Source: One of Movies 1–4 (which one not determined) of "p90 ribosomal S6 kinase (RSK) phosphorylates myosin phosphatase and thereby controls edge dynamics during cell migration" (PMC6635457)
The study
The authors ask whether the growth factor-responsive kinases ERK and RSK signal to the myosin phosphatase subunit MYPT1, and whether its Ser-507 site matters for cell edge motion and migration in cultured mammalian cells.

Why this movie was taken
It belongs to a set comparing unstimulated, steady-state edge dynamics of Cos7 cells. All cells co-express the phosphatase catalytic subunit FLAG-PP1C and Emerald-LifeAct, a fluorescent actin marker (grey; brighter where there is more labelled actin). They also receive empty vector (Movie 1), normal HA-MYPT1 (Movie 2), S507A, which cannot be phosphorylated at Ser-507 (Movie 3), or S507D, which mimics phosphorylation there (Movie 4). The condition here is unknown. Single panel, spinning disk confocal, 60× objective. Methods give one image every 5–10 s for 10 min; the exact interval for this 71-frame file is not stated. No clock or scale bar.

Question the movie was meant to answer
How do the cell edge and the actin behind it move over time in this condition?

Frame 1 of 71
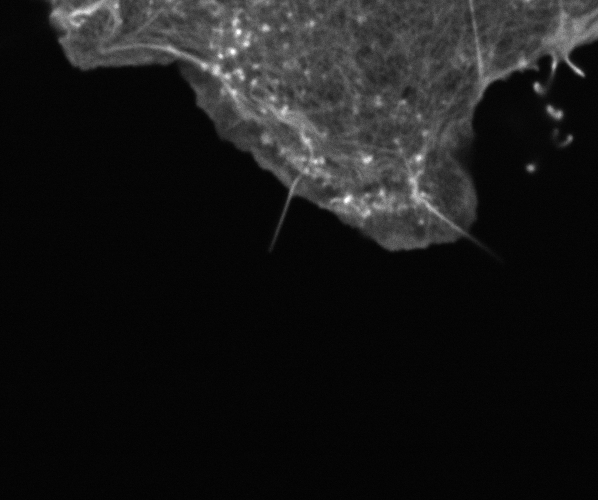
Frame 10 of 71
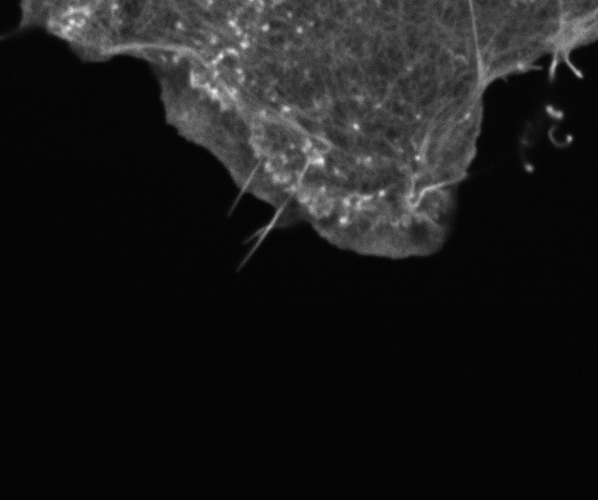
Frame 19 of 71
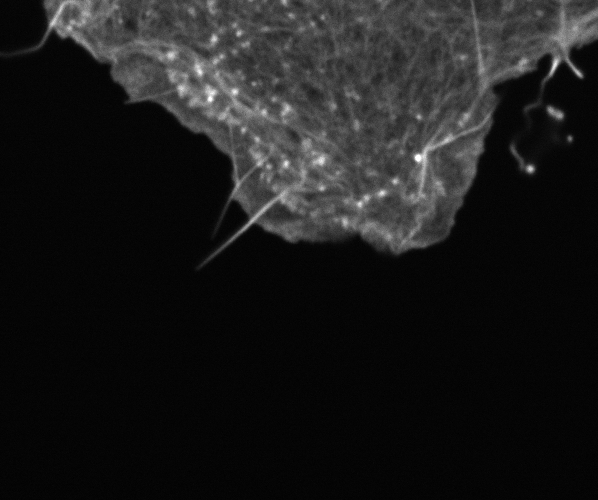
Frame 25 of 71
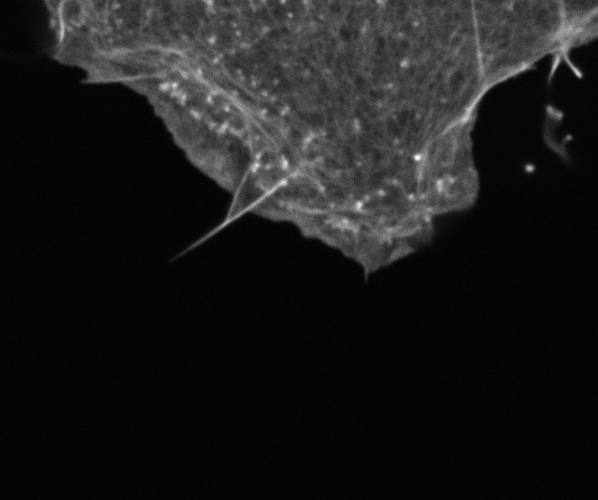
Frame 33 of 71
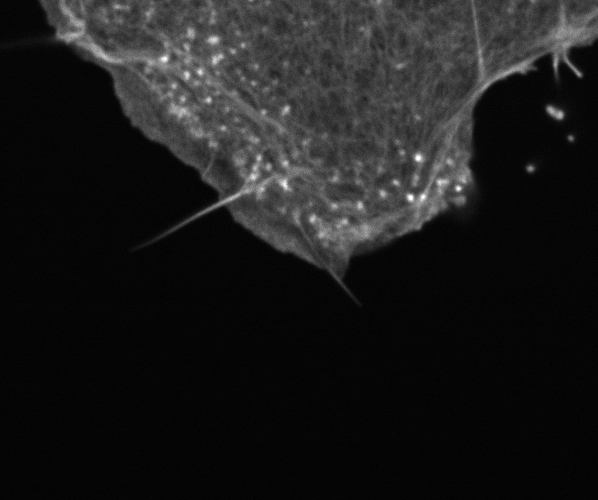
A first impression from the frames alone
Some actin puncta do not move while the edge collapses, regrows and streams past them. The notes treat the puncta as one population that gathers, scatters and drifts. Some seem to be a separate, immobile class. A bright punctum inside the upper flank keeps its place from about frame 17 to 49, and a spot is visible at the same place near the start and again at the end. A close doublet and two single puncta behind the lateral sheet hold their places from about frame 43, the doublet to frame 71 and the singles for at least 12 frames. Meanwhile the margin advances, bundles sweep by and neighbouring clusters form and disperse. Spots that ignore rearward flow for minutes are probably tied to the substrate. Podosome-like cores, long-lived clathrin plaques with actin, or small adhesions are guesses. The lateral ones become clear as the sheet collapse and actin ring resolve (frames 41-43), so collapse may seed or expose them.

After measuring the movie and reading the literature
Actin dots stay fixed while cell edge moves
In this one crawling cell, 80 small spots rich in actin (the protein that moves the cell edge) kept to fixed places for at least 30 of 71 frames, flickering in brightness, while the edge advanced well beyond most of them.

What could not be tested comes first. There is one actin channel, one cell per condition and no condition label, so the molecular identity of the spots, their height in the cell and any link to MYPT1 are untested. Two of the reader's ideas also fared badly. A separate immobile class is only weakly supported, since mobility has one skewed peak and the other three movies prefer a single component. The edge collapse at frames 41-43 does not seed the spots: 45 of 80 long-lived sites are already occupied in frames 1-3, and births of still tracks show no burst then.

The observation itself is sound and broader than reported. The named spot is present in 71 of 71 frames, within about 1 px until frame 49 and 3 px away at the end. It is one of 80 distinct in-cell sites that hold a spot in at least 30 of 71 frames, 54 of them in at least 40. Their scatter is 0.75 px, close to the 0.5 px of debris lying on the glass. Randomly shifted frames give none. My first count of 87 included debris and duplicates, now removed.

For 79 of 80 sites the distance to the cell edge changes by more than 20 px while the spot is on. Brightness rises and falls smoothly at a fixed place, as kymographs show. Flow of other actin past the spots is weaker evidence: about 0.12 px per frame inward, absent close to the margin, and partly correlated with spot motion. Moving puncta exist as well; with a wider link gate 47 of 199 tracks travel over 8 px.

The best explanation, by inference, is ventral foci attached to the glass and left behind as the lamella extends. Podosome-like cores and actin at long-lived clathrin structures fit about equally. Such clathrin structures are reported in COS cells. The nearest paper opened describes LifeAct puncta in NRK cells that drift until myosin II is blocked.

All three other movies hold some still spots, but they rarely last: 0, 0 and 3 still tracks of at least 40 frames against 32 here. The still fraction is not consistently higher here, so I make no claim about myosin phosphatase. The source paper shows such spots in Figures 4 and 8 but plots only edge motion there and in Figures S3, S6 and S7. What is left as new is a count and position record in one cell, of modest interest.

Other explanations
(a) Podosome or invadopodium-like cores, about 35%: round foci about 6-7 px wide behind the margin; no ring or degradation marker. (b) Actin at clathrin plaques or recurrent hot spots, about 33%: reported on adherent surfaces of COS cells; no clathrin label. (c) Small adhesions, about 12%: fixed, but these spots are round. (d) Cortical actin nodes, about 10%: same LifeAct look, but in NRK cells they drift unless myosin II is blocked. (e) Dorsal microvilli seen end-on, about 4%: should ride the flow (inference). (f) Successive moving puncta, about 4%: smooth brightness and vertical streaks oppose it. (g) Detector artefact, stuck dirt or repeated frames, about 2%: frame differences are steady and 11 of 80 sites were outside the cell at some frame. Shares for a-c together give the 80% for anchored foci.

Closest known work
Nearest opened: PMC5708734 (passages), LifeAct actin clusters near the ventral membrane of NRK cells that transiently recruit podosome proteins. Same: round LifeAct puncta. Differs: they drift at 0.011-0.013 um/s and stop with blebbistatin; the passages I read do not follow them past a moving edge. Second opened: PMC2731173 (passages), long-lived clathrin plaques and hot spots on adherent surfaces, COS cells mentioned; differs in label and question. PMC5511353 (passages; abstract): F-actin at clathrin plaques. Abstract only: PMC6148028, PMC2535565, PMC1885947. What is left as new: only the count and position record of still LifeAct foci in one Cos7 cell as its edge advances past them.

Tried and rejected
Stage-fixed artefact, chance alignment, successive passing puncta, seeding by the frame 41-43 collapse, and a clean two-class split. Corrected: the 87-site count in a check held 4 debris rows and 3 duplicates; the clean count is 80. The birth histogram in a check cannot show late births because 30 occupied frames were required. A check returned nothing and is unused. No speeds in um/s are given because pixel size and interval are unknown.

